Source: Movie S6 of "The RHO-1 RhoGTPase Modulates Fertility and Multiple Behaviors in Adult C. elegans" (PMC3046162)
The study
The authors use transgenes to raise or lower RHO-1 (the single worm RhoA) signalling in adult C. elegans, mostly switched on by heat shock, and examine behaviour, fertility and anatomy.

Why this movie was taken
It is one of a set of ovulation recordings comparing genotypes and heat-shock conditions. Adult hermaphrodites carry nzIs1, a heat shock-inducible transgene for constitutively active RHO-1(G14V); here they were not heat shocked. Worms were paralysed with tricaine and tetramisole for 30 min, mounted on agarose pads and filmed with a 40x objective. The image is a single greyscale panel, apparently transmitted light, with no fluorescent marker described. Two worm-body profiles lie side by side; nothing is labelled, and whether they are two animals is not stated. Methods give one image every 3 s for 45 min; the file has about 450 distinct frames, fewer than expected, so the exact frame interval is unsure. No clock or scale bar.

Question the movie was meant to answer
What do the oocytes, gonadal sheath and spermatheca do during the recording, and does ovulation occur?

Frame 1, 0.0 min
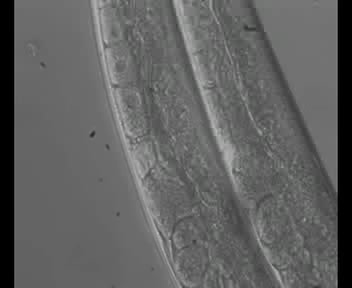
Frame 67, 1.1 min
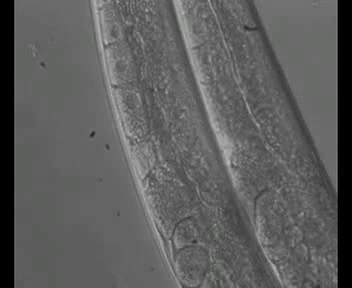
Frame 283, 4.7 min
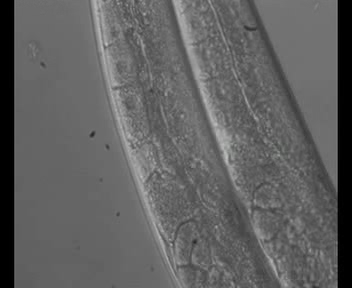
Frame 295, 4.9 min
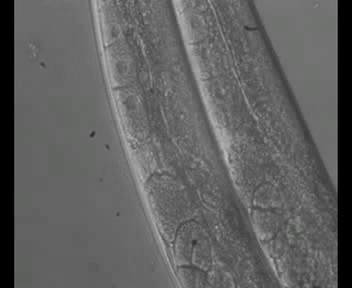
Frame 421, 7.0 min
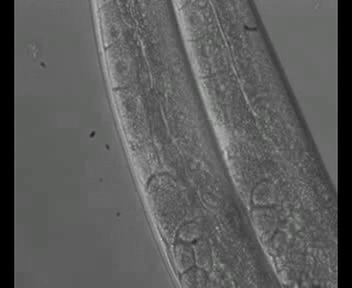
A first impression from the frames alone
The zygote dates the last ovulation: this arm has probably waited well over 30 min, whichever frame interval is right. Seen: the cell beside the spermatheca starts ruffling near 21.7 labelled min and shows pronuclei by 25-28 min. The first oocyte keeps its nucleus to the end. Known: cortical contraction with pronuclear formation comes about 25 min after fertilisation (PMC2323969). Inference: if labels are real time, fertilisation was about 3 min before filming and the wait is about 48 min. At 3 s per image, ruffling starts near 11 real min, fertilisation was about 14 min before filming and the wait is about 36-37 min. Both exceed the roughly 20 min wild-type interval (PMC6473838), and a drug-slowed zygote would make the wait longer. This corrects the summary's statement that a 22 min pause is close to normal. Either estimate also puts the last ovulation within or near the drug soak, so the system may have ovulated once under or just before drug and then stalled.

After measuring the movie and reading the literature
One-cell embryo dates the last ovulation
In the one ovary arm that could be dated, a newly fertilised egg passing through recognisable stages works as a clock and suggests the worm had gone more than 30 minutes, perhaps about 50, without ovulating.

How long had this gonad arm gone without ovulating? Nothing ovulates in the film, so the youngest embryo is the only way to look back. This rests on one arm of one, in the only movie of the condition. Acquisition times, soak time and drug-free animals are unavailable, so cause is untested.

The observation holds. A granular cell lies on the uterine side of the spermatheca from frame 1. Its cortex is smooth until about frame 1250-1290, when a lasting notch forms. One pronucleus appears by about 1541-1596 and two are plain by 1791-1856. They meet near 1910-1990. This is the normal first cell cycle, so the cell is a zygote. The first oocyte keeps its nucleus throughout; the same measurement detects nuclear breakdown in wild type.

Pronuclei form about 25 min after fertilisation. On labelled time that means 1-4 min before filming, but the egg was already in the uterus and wild-type transit takes about 5 min. The wait is then about 50 min. If images were really 3 s apart, it is about 35-37 min. Both exceed 30.

Which clock is right is less certain. For 6 s: about 450 and 299 distinct images in S6 and S5 are near one half and one third of the 900 implied by Methods, and ruffling to pronuclear meeting takes a plausible 10-12 min. Against: wild-type transit in S5 is about 12.5 min on its labelled clock and about 4 min at 3 s per image; division should be plain before the end on labelled time, given about 244 s for mitosis, but is not; and S8's count of about 411 does not fit. I give 6 s 65%.

Is the wait abnormal? Against the wild-type 20 min cycle, yes. Yet brood is about 145 versus 225, suggesting an average near 31 min for this strain. Wild-type S5 gives a tentative 17-27 min on labelled time, but about 32 min on the 3 s clock, where the contrast with S6 nearly vanishes.

The paper already reports no ovulation in 45 min in this strain, ovulation in every wild type, and suggests leaky expression with handling stress. New here is only the dating, which places the last ovulation near or inside the soak. It cannot separate acute stalling from chronic slowness. Staging the youngest embryo per arm in drugged and undrugged animals, with and without nzIs1, would decide.

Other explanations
1. Normal long interval for this strain, no stall: about 20%. Unheated nzIs1 brood is about 145 versus 225 (Fig 5); with equal laying time the mean interval would be about 31 min (inference). A 35 min wait would be ordinary, 50 min only moderately long.
2. Drug or mounting stall independent of genotype: about 15%. Against: the text says every wild type ovulated at least once under the protocol; S5 does; another lab films ovulation in tricaine plus levamisole (PMC5148669). No drug-free film in this set.
3. Handling or drug stress with leaky RHO-1(G14V): about 40%, the authors' suggestion. Compatible, untested.
4. Chronic leaky slowing: about 25%; reduced brood supports it.
5. Clock error: a slowed zygote lengthens the wait. To get below 30 min, filming must be 22.5 min real time and fertilisation under 8 min before it.
6. Not a zygote or not from this arm: under 5%; it abuts the spermatheca and goes through ruffling, two pronuclei and their meeting.
Rivals 1-4 concern cause and overlap with either frame interval.

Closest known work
Nearest: PMC3046162 (source, opened). Same: no ovulation in 45 min in this strain, with the handling-stress idea. Left as new: only the embryo-based dating, which adds roughly 5 min before filming (12-14 min if 3 s per image) and places the last ovulation near or inside the soak.
PMC2323969 (opened): supplies the clock, about 25 min to pronuclei with contractions; not used to date ovulation.
PMC6473838 (opened): about 20 min ovulation cycle.
PMC7340503 (opened): wild-type entry and fertilisation in 5 min.
PMC5148669 (opened): ovulation filmed in tricaine plus levamisole; no embryo dating.
PMC11022077 (opened): wild-type first mitosis about 244 s.
Searches found no direct match; these are title and abstract searches and cannot exclude one.

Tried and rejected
- Texture map to segment pronuclei: uninformative.
- First cleavage as a time check: not clearly seen, which counts against 6 s per image.
- S5 older embryo as a wild-type clock: bright central body at about 551-691, elongated at about 721-811. If spindle, the interval is about 17-27 min on labelled time, but about 32 min at 3 s per distinct image, close to the 35-37 min that S6 gives on the same clock. So the S5/S6 contrast depends on the frame interval; identity of the body is also unsure.
- Lost time at frame 1891: change confined to the zygote, gap unlikely but not excluded.
- S7, S8: no zygote suitable for staging.
- Second profile of S6: not measured.

